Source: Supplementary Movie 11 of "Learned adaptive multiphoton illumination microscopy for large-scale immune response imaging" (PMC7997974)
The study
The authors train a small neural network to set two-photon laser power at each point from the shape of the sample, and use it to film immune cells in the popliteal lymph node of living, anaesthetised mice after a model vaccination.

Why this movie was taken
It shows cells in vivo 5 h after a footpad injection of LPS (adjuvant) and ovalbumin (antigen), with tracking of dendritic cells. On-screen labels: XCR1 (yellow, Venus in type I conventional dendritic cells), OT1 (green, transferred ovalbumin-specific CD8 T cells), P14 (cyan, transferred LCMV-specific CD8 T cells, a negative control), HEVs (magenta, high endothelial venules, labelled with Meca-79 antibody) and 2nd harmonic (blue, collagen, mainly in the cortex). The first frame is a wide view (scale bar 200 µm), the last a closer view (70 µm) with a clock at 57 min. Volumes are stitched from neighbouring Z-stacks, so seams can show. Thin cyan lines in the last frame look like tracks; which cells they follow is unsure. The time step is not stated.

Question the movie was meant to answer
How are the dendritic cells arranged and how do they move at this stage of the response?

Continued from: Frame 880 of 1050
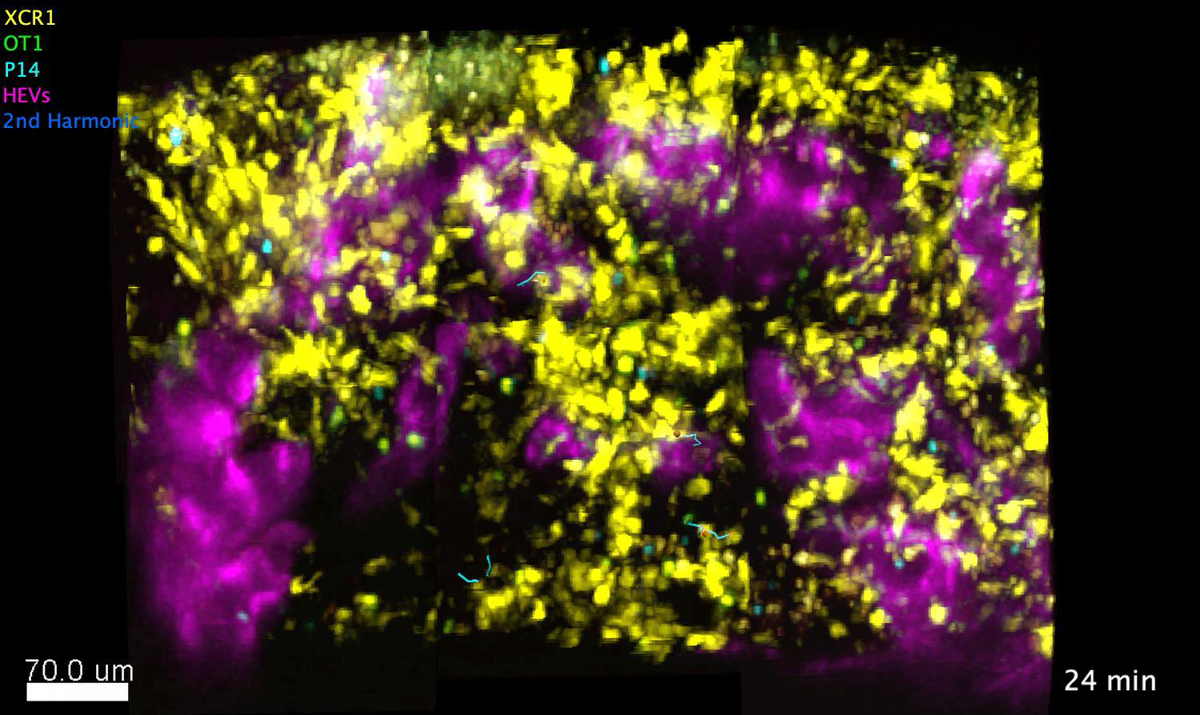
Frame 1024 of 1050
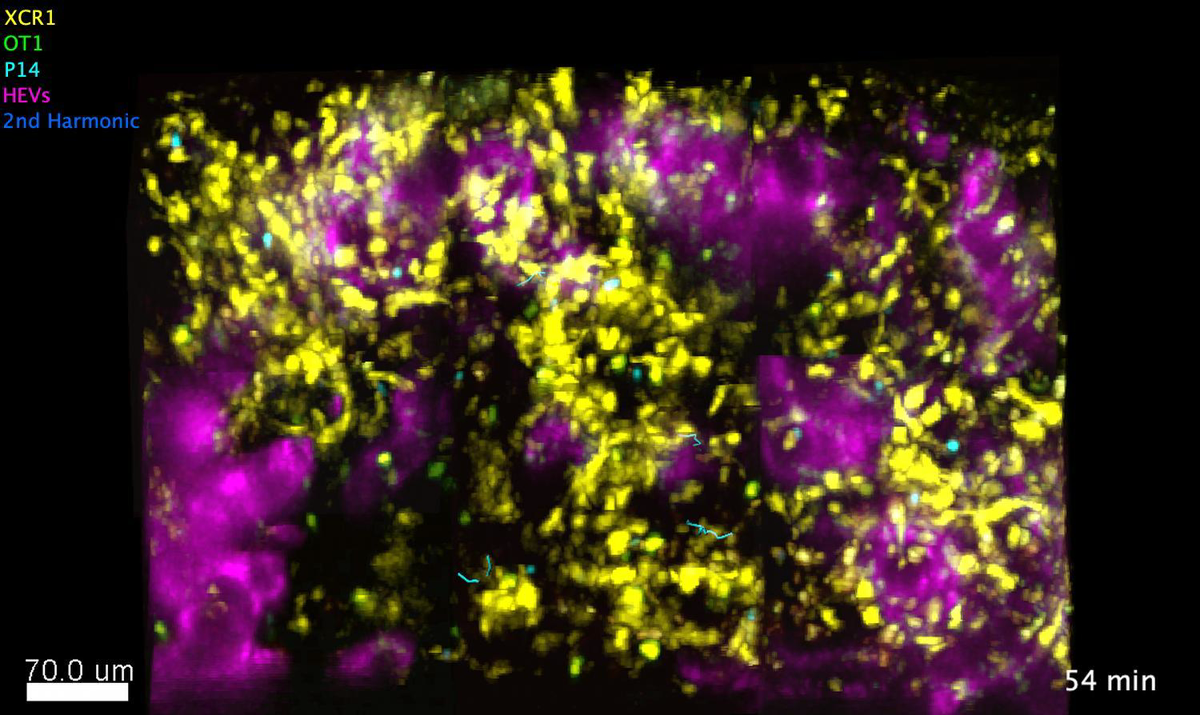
The XCR1+ dendritic cells still behave as residents over these 30 min: their central network and the compact group within the upper HEV ring stay in place while cell outlines change. The deep interior, which filled earlier, stays filled at about 30% XCR1-Venus coverage, so the groups there outlast the tracks. From about 39 min, XCR1+ bodies and processes beside the large left-flank HEV resolve into a ring about 30 by 50 µm around a small Meca-79-labelled piece. Dendritic cells may be wrapping a small vessel; in unstimulated nodes many type I dendritic cells encase stretches of blood vessel (PMC7233132), so this need not be a response to LPS. XCR1+ signal beneath the capsule falls to less than half while a Meca-79-labelled piece appears at the opposite edge, so a shift in sampled tissue probably contributes to both changes.

The last tracks end at about 27 min and their markers disappear, although surrounding cells keep changing. Tracking has therefore probably ended, and it cannot show whether cells go on joining groups.

Two P14 cells on the left flank appear to remain within roughly 10 µm throughout, so prolonged stillness without cognate antigen persists. Probable OT1 cells stay scattered, giving no sign of ovalbumin-specific clustering by 54 min.

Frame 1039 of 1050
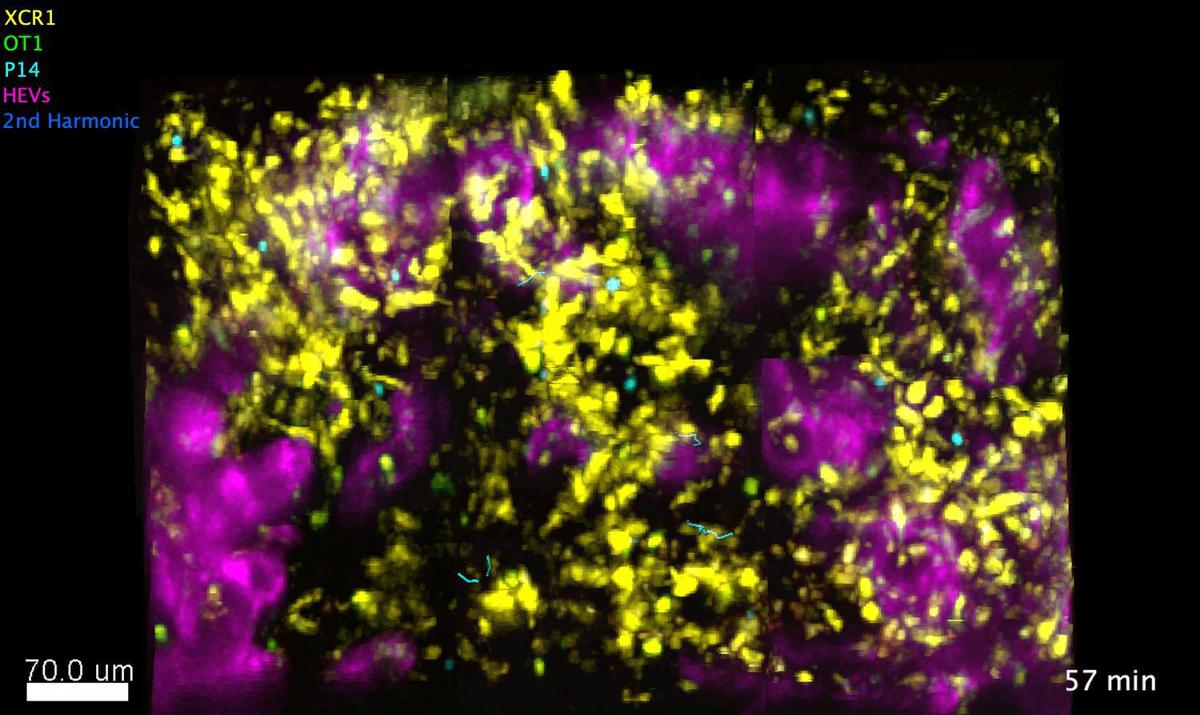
The XCR1+ dendritic cells end the recording as residents: over these 3 min their central network, the group within the upper HEV ring and the large bodies on the right flank keep their sites. Finer arrangements are less durable. The ring beside the large left-flank HEV loses much of its outline, though processes still border the small Meca-79-labelled piece inside it, and a right-flank strand breaks into separate bodies. Dendrites may be retracting, but several HEV lumens sharpen at the same time, so a shift in sampled depth probably contributes.

Most matchable P14 cells stay within about 10 µm. One beside the upper HEV ring brightens at the site it already occupied among XCR1+ cells, so it is another still cell rather than an arrival, while others vanish, including one at a small ring-shaped HEV on the right flank. Those could have crawled or changed depth; no vessel crossing is resolved. Probable OT1 cells remain scattered, and the unchanged tracks add no evidence about dendritic cell speed.

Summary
About 5 h after LPS and ovalbumin injection, this popliteal lymph node brings lymphocytes and cross-presenting dendritic cells into the same tissue. In other nodes, naive T cells enter through HEVs and search dendritic cells for antigen. Here, XCR1+ dendritic cells fill the spaces between ring-shaped and branching HEVs, with P14 and scattered OT1 cells among them. Frames 1–280 probably turn a single time point, so they show anatomy, not response.

From about frame 289 the movie presents a recorded volume, probably replaying the same hour in three views (clock 0–57 min). The dendritic cells keep their main territories while outlines and fine strands change. Some tracked cells converge or approach existing groups in the first 27 min, after which tracking ends, and the deep interior fills with XCR1+ signal over the same period. Many P14 and some probable OT1 cells stay within about 10 µm for many minutes, while others shift or disappear. No ovalbumin-specific OT1 cluster forms by 57 min. Changes in sampled depth probably cause part of the apparent remodelling.

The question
The movie answers this partly. For arrangement, XCR1+ dendritic cells form a dense, uneven network from beneath the capsule into the interior, with compact groups beside HEVs (frames 289, 412, 694, 1039). Depth smearing prevents claims of contact. For movement, there is no mass migration, but cells crawl locally and gather: one tracked pair closes from about 24 to 8 µm in 9 min, and other tracked cells move 15–19 µm toward dense groups (frame 880), starting near 3 µm/min and averaging about 1 µm/min over longer tracks. The authors describe these as tracked dendritic cells showing clustering behaviour, and the movie supports that for a few selected cells. It cannot show how common clustering is. Their cleared, unimmunised node already shows XCR1+ cells spread widely between HEVs, so the broad arrangement need not be caused by LPS. Without live tracks from an unvaccinated node, the clustering cannot be attributed to LPS either.

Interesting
1. XCR1+ coverage of the deep interior doubles from about 15% to 30% in the first half hour, beside the converging pair, and then holds (frames 742–1024). It could be cluster growth. Confidence is moderate for the rise, low for recruitment, since sampled depth may shift. Test it by tracking all XCR1+ cells in three dimensions with a fixed depth landmark, with and without LPS.

2. A compact XCR1+ group stays within or beside the upper HEV ring, and processes briefly ring a small Meca-79-labelled piece (frames 1024–1039). Type I dendritic cells encase vessels in unstimulated nodes (PMC7233132), so this could be a standing niche at T-cell entry sites. Confidence is moderate for position, low for function. Test it by imaging newly transferred T cells as they exit.

3. P14 cells, which lack their antigen, pause for 9 min or longer, as some OT1 cells do (frames 694–1024). LPS-conditioned tissue, crowding or anaesthesia could slow both, though volumes 3 min apart would miss fast cells. Confidence is moderate that the pauses are real, low about their cause. Compare speeds with and without LPS, using faster, drift-corrected imaging.

4. P14 cells lie shallow and probable OT1 cells deepest throughout the depth views (frames 412–742). Confidence is high for the measured difference, low for separate zones, since the labels may fade differently with depth. Test it by swapping the OT1 and P14 labels.

